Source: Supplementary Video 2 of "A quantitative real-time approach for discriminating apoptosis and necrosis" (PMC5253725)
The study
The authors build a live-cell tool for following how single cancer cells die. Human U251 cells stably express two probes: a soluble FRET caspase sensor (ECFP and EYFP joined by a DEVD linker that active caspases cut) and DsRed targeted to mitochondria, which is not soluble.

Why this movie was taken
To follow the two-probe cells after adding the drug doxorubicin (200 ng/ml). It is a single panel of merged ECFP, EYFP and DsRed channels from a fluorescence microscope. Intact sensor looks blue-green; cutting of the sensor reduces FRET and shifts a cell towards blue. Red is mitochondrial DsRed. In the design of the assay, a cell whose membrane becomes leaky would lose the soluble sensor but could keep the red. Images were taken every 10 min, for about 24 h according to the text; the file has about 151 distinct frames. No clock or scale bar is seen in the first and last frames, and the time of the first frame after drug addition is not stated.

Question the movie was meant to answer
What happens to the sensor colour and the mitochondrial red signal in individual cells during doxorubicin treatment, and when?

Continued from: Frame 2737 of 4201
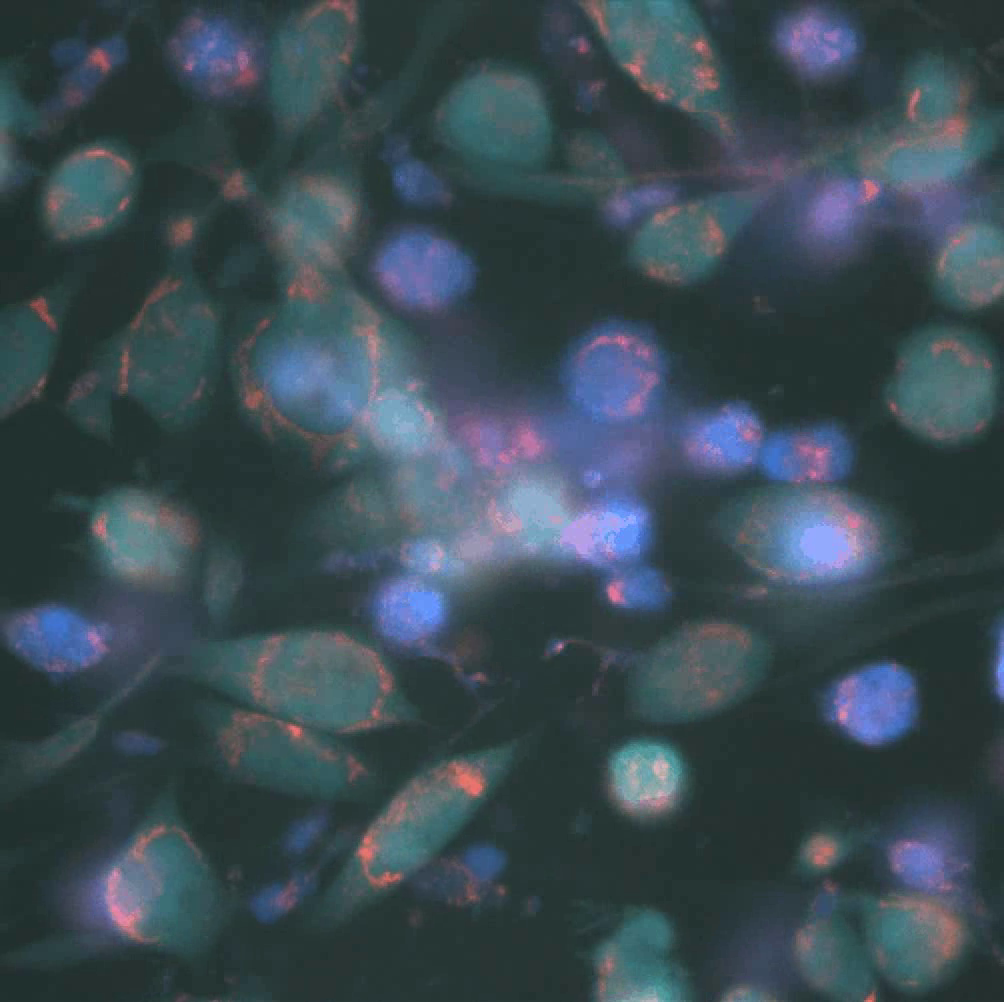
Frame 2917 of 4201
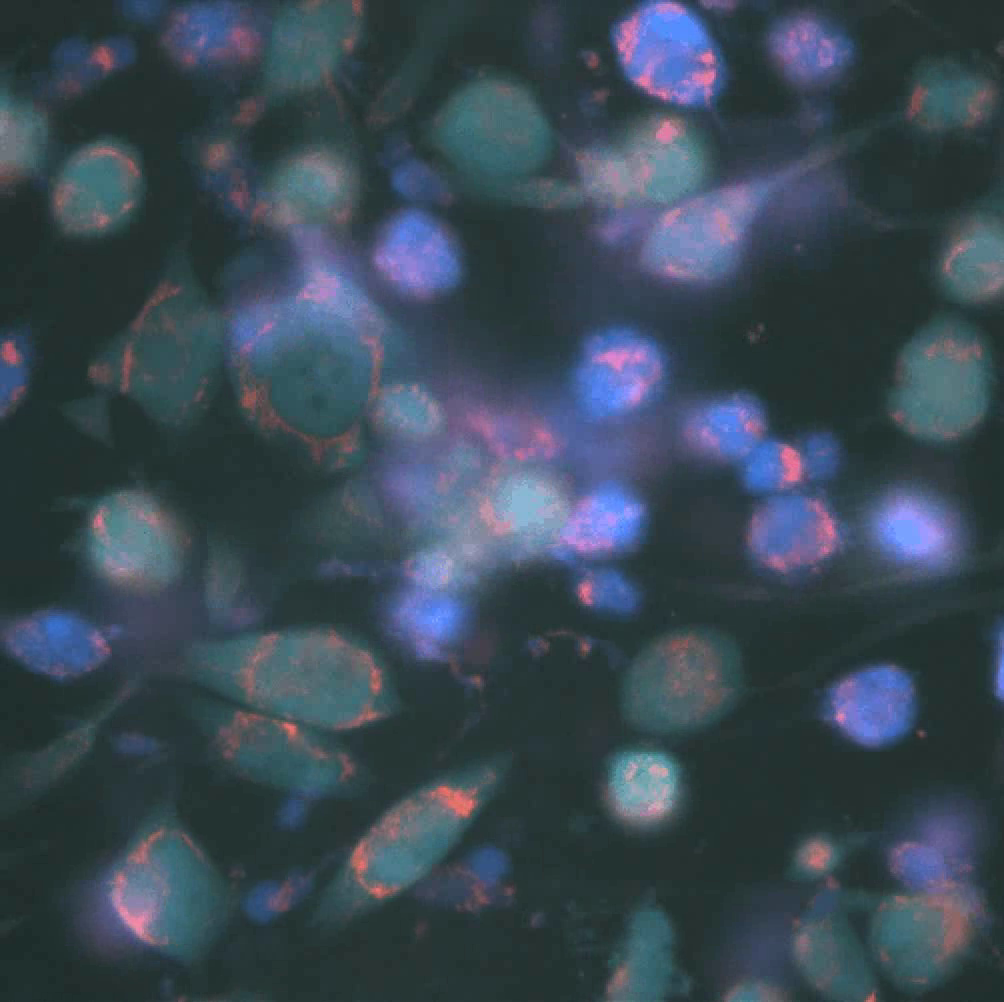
Caspase activation keeps claiming cells one at a time, reaching three more by about 16.2 hours. The elongated cell at the upper edge loses FRET within 10-20 minutes, then over the next half hour contracts into a compact ovoid that keeps bright, punctate DsRed. The cell under the bright low-FRET body on the right switches about 20 minutes later and shrinks into a sphere edged with mitochondria. It separates from that body, confirming that these were two cells. A cell at the left edge also turns low-FRET and contracts.

One low-FRET cell beside the cluster divides into lobes while its DsRed condenses into a band between them. This is probably blebbing toward apoptotic bodies, with mitochondria gathered by the contracting cell.

The large cell left of the cluster shows an uncleaved nucleus once overlying low-FRET material shifts away. A paler cell at upper right may only be overlapped by a blurred neighbour.

The isolated sphere retains both probes about three hours after switching, so there is still no evident leakage.

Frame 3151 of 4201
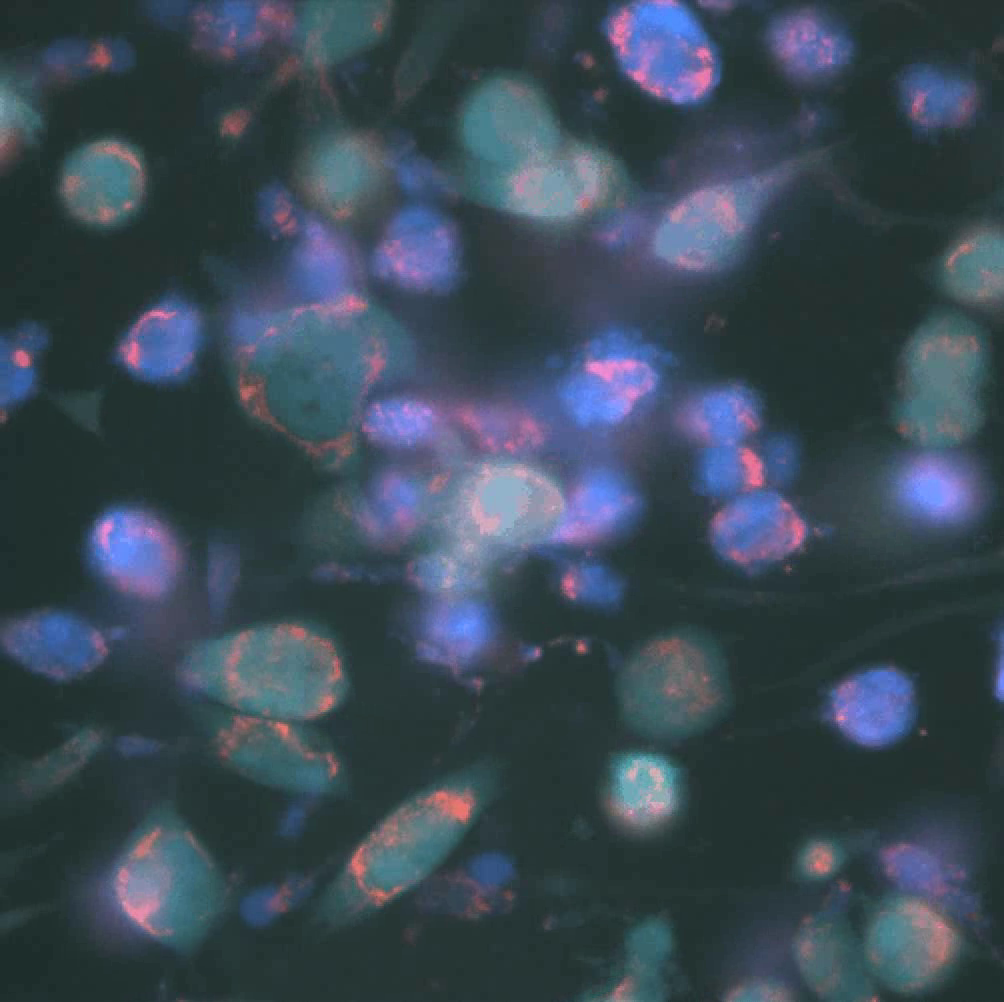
Caspase activation catches four more cells by about 17.5 hours. The clearest is the spread cell left of the cluster: it loses FRET within one 10-minute step while still flat and angular, with thread-like mitochondria, then contracts into a compact body within roughly the next 20 minutes. Sensor cleavage thus comes before the collapse here, as expected if executioner caspases dismantle the cytoskeleton. The rounded cell below it, the small cell beside the large nucleus and, last, the isolated cell at upper right also switch, all keeping DsRed.

A cell above the cluster, already low-FRET, sheds small sensor-filled blebs around its upper edge while its mitochondria stay bunched in the body. Actomyosin pressure probably pushes cytoplasm out where the cortex has weakened.

Uncleaved cells remain mobile: two at the top slide together. An uncleaved cell at the right lengthens and develops a waist, but no separation shows whether it is dividing.

The isolated sphere holds both probes after more than four hours, so gross leakage is still absent there.

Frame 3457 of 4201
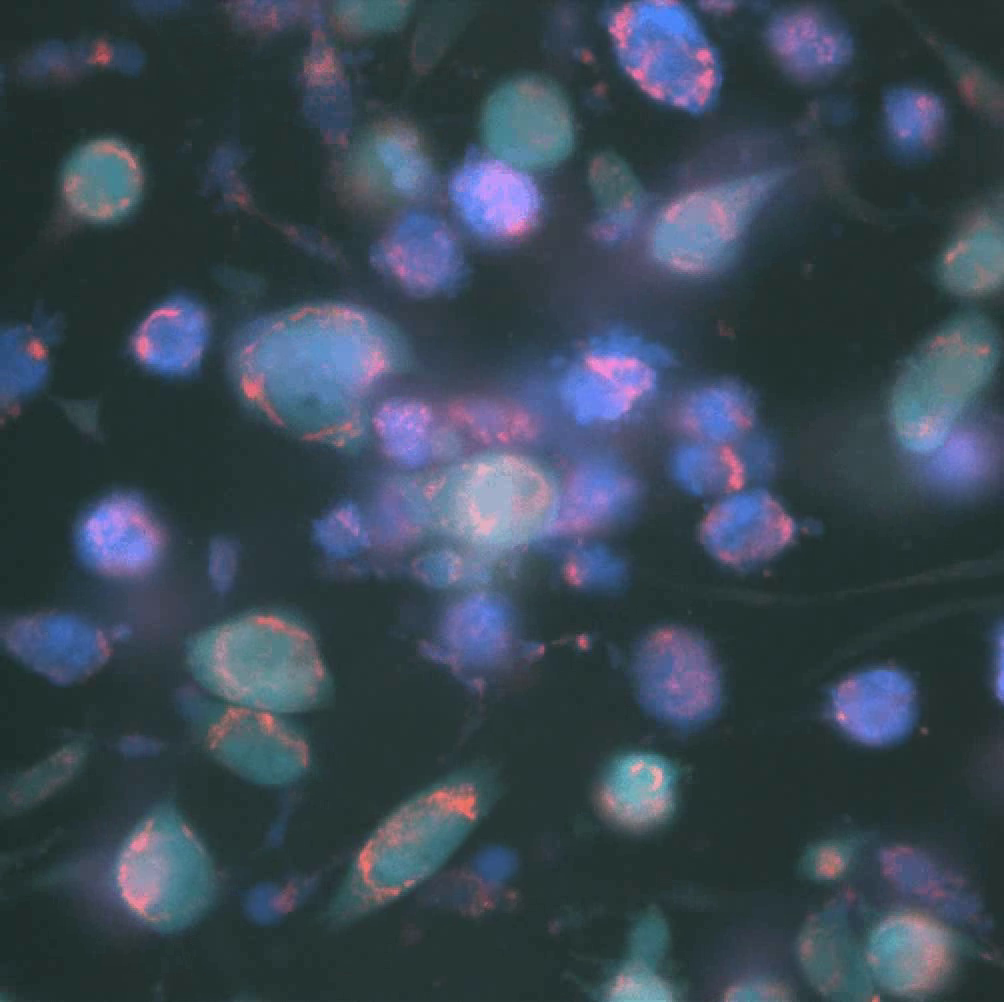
Caspase activation claims three more cells by about 19.2 hours. A faint cell at the cluster's left edge goes first: it loses FRET in place within 10 minutes, then breaks into blebs and contracts into a compact low-FRET body over about 40 minutes. The lower cell of the touching pair at the top keeps uncleaved sensor for about 70 minutes. It then loses FRET throughout within one 10-minute step while still oval, and over the next 20 minutes collapses into a bright sphere with DsRed retained. Its touching partner stays uncleaved, so contact alone does not synchronize death. Last, the round uncleaved cell below and right of the cluster switches within about 20 minutes and shrinks.

The large cell left of the cluster acquires low-FRET signal gradually from its upper side, while its outline and mitochondrial ring persist. Cleavage of a freely diffusing sensor should appear throughout, so an overlying dying body is likelier.

The waisted cell at the right straightens without separating, which argues against completed division. The isolated sphere retains both probes after about six hours, still without evident leakage.

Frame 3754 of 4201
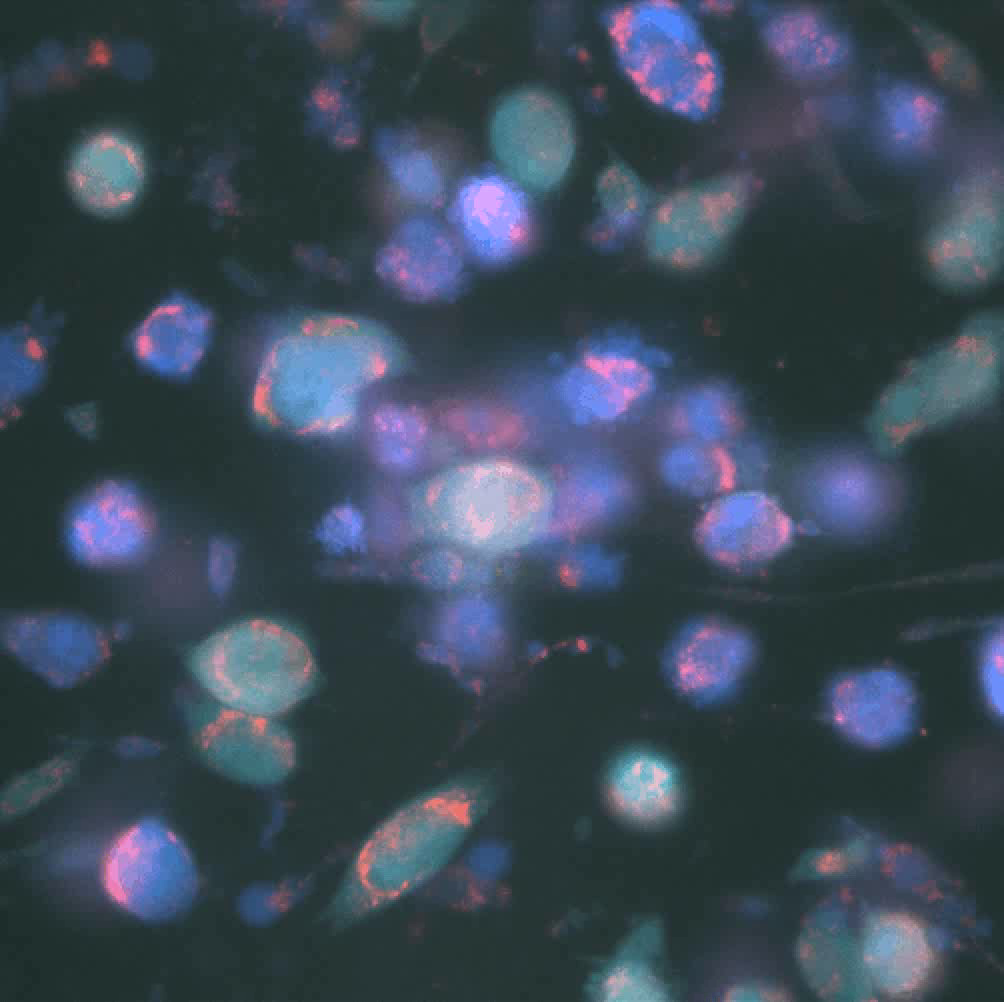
Caspase activation is claiming fewer visible cells by about 20.8 hours, with one clear new switch. The teardrop-shaped cell at lower left keeps uncleaved sensor for most of this interval, then turns low-FRET throughout within the last 10-minute step. It is still nearly full-sized, with DsRed crowded along one side, so cleavage again precedes most of the shrinkage. The low-FRET cell below and right of the cluster, caught by the last switch, finishes contracting into a compact sphere.

The pear-shaped cell at upper right regains a clearly uncleaved appearance as low-FRET haze drifts off it. DEVD cleavage is irreversible, so this was overlap, probably from a detached dying body. The formerly waisted cell stretches and separates from another such body, its sensor uncleaved. The large cell left of the cluster contracts late but stays intermediate in FRET, so overlap and partial cleavage both remain possible.

The isolated sphere still holds both probes about eight hours after switching, so gross leakage is still not evident.

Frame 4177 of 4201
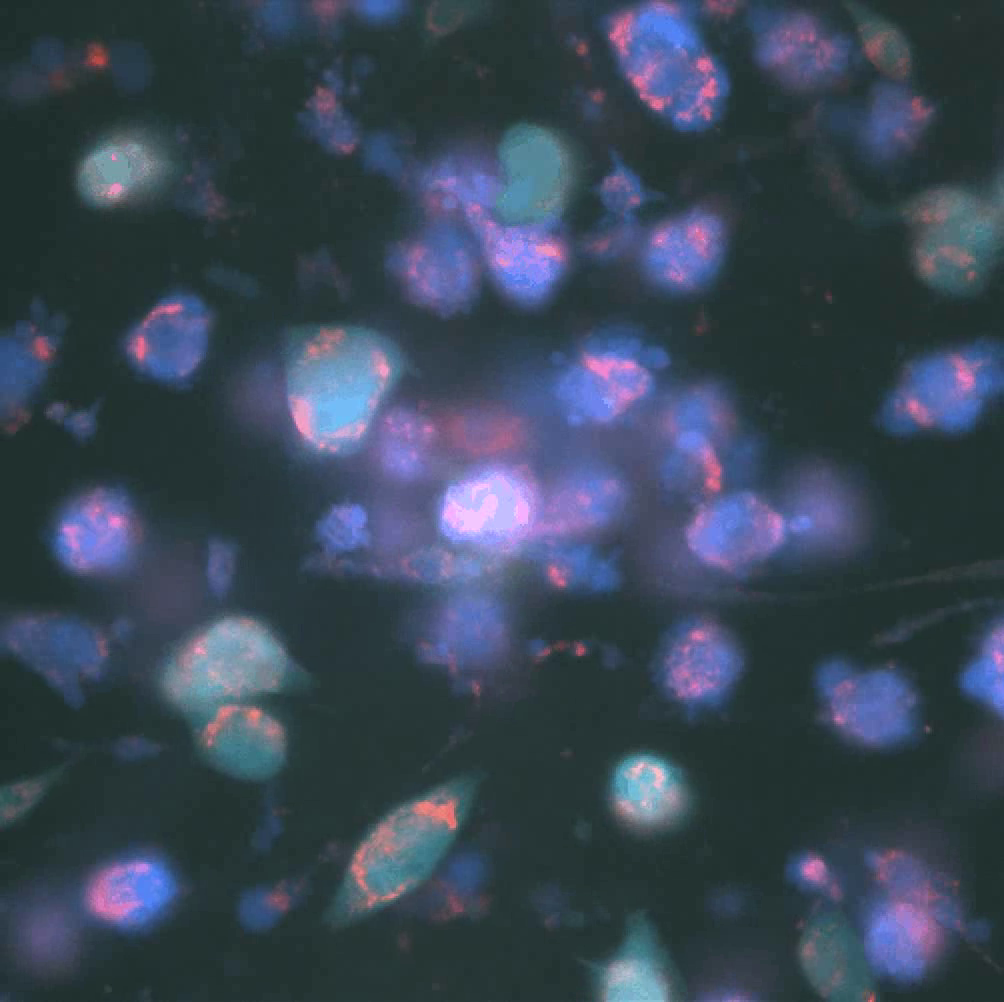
Caspase activation picks up again between about 21 and 23 hours, reaching at least five more cells. The tapered cell above the cluster and, 10 minutes later, the formerly waisted cell at the right lose FRET before most of their contraction. The pale cell at the cluster's centre follows within 20 minutes and becomes a compact, bright body. A round cell at lower right switches later, at about 22.3 hours, and the small cell with thin projections above the cluster only within about the last 20 minutes. All keep visible DsRed.

Several cells, including the bottom spindle and the touching pair at lower left, remain uncleaved. Such staggered timing probably reflects differences in DNA damage or in apoptosis-regulator levels. The large cell left of the cluster stays intermediate and patchy, which still favours overlap over partial cleavage.

The isolated sphere keeps both probes more than ten hours after switching, though late on it pushes out one bleb that carries sensor but no visible DsRed. The movie therefore fits caspase-dependent apoptosis without evident late membrane leakage, though slow or partial loss cannot be excluded.

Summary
Doxorubicin damages DNA by poisoning topoisomerase II, and the sensor reports when executioner caspases follow. Over the first 3 h, many U251 cells retracted their processes and became compact while their sensor stayed uncleaved. Low-FRET bodies were present from the start; one spindle cell probably switched between 4 and 5 h, and the first clear switch in place came at about 8.2 h. From about 11 to 19 h, cells lost FRET one by one, each usually within one or two 10-min images, and more followed between 21 and 23 h. Where the order was visible, FRET loss came before most of the contraction: the isolated cell lost about a fifth of its diameter only in the half hour after its switch. This fits caspases dismantling the cytoskeleton. Processes beaded and some bodies blebbed, while DsRed stayed in the cell body. Living neighbours kept moving, and several cells remained uncleaved at the end. The staggered, abrupt timing fits an all-or-none switch set off separately in each cell, probably through mitochondrial permeabilization, which these probes do not measure. Without untreated cells, the drug's own contribution cannot be separated from imaging stress or crowding.

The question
Individual cells change abruptly from uncleaved to low-FRET sensor and keep mitochondrial DsRed. The movie answers this part clearly: the isolated cell switches at about 12.8 h, within one 10-min image, stands free by frame 2404 (13.3 h) and keeps both probes through 4177 (23.2 h). Frames 1594, 2107 and 2737-3457 show further switches in place. Times run from the first frame at 10 min per image, since the delay after drug addition is unknown.

Later membrane leakage is only partly answered. In other movies of the study (Videos 4A and 5A), sensor disappears almost completely from cells that keep DsRed; no well-resolved cell here does that. The upper-left remnant, which switched at 8.8 h, loses roughly 40% of its sensor signal between frames 2107 and 4177 while its DsRed persists, so slow or partial loss is possible. A blurred body in the central cluster is already red-rich at 2107, but defocus and overlap prevent a firm reading. Doxorubicin itself fluoresces and concentrates in nuclei [PMC1977458], so diffuse red in old bodies need not all be DsRed.

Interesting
1. One rounded cell below the central cluster keeps bright, uncleaved sensor from frame 1594 to 4177, about 14 h, without losing signal. It could be weakly attached, arrested, or dying without caspases, but its membrane is evidently not leaky. Its persistence is fairly certain, its state unknown. A DNA stain, a cell-cycle reporter and drug washout would help.

2. The isolated sphere's summed sensor signal falls by about a quarter from its peak after switching to the end, while its low-FRET ratio and DsRed persist. Slow leakage, degradation, bleaching and focus are all possible; confidence in the cause is low. Separate ECFP and EYFP intensities, a membrane-impermeant dye and z-stacks would discriminate.

3. Blebs carry mainly sensor while DsRed stays in the body: in the blebbing cell above the cluster (frames 3151 and 4177), the two-lobed remnant (from about 12-13 h) and, late, the isolated sphere. A body can therefore look red-rich because its sensor has moved into a bleb, not because it leaked. Contraction may gather mitochondria, or the blebs may be too narrow for them. The pattern is fairly certain, the cause is not. ROCK inhibition and confocal imaging could test it.

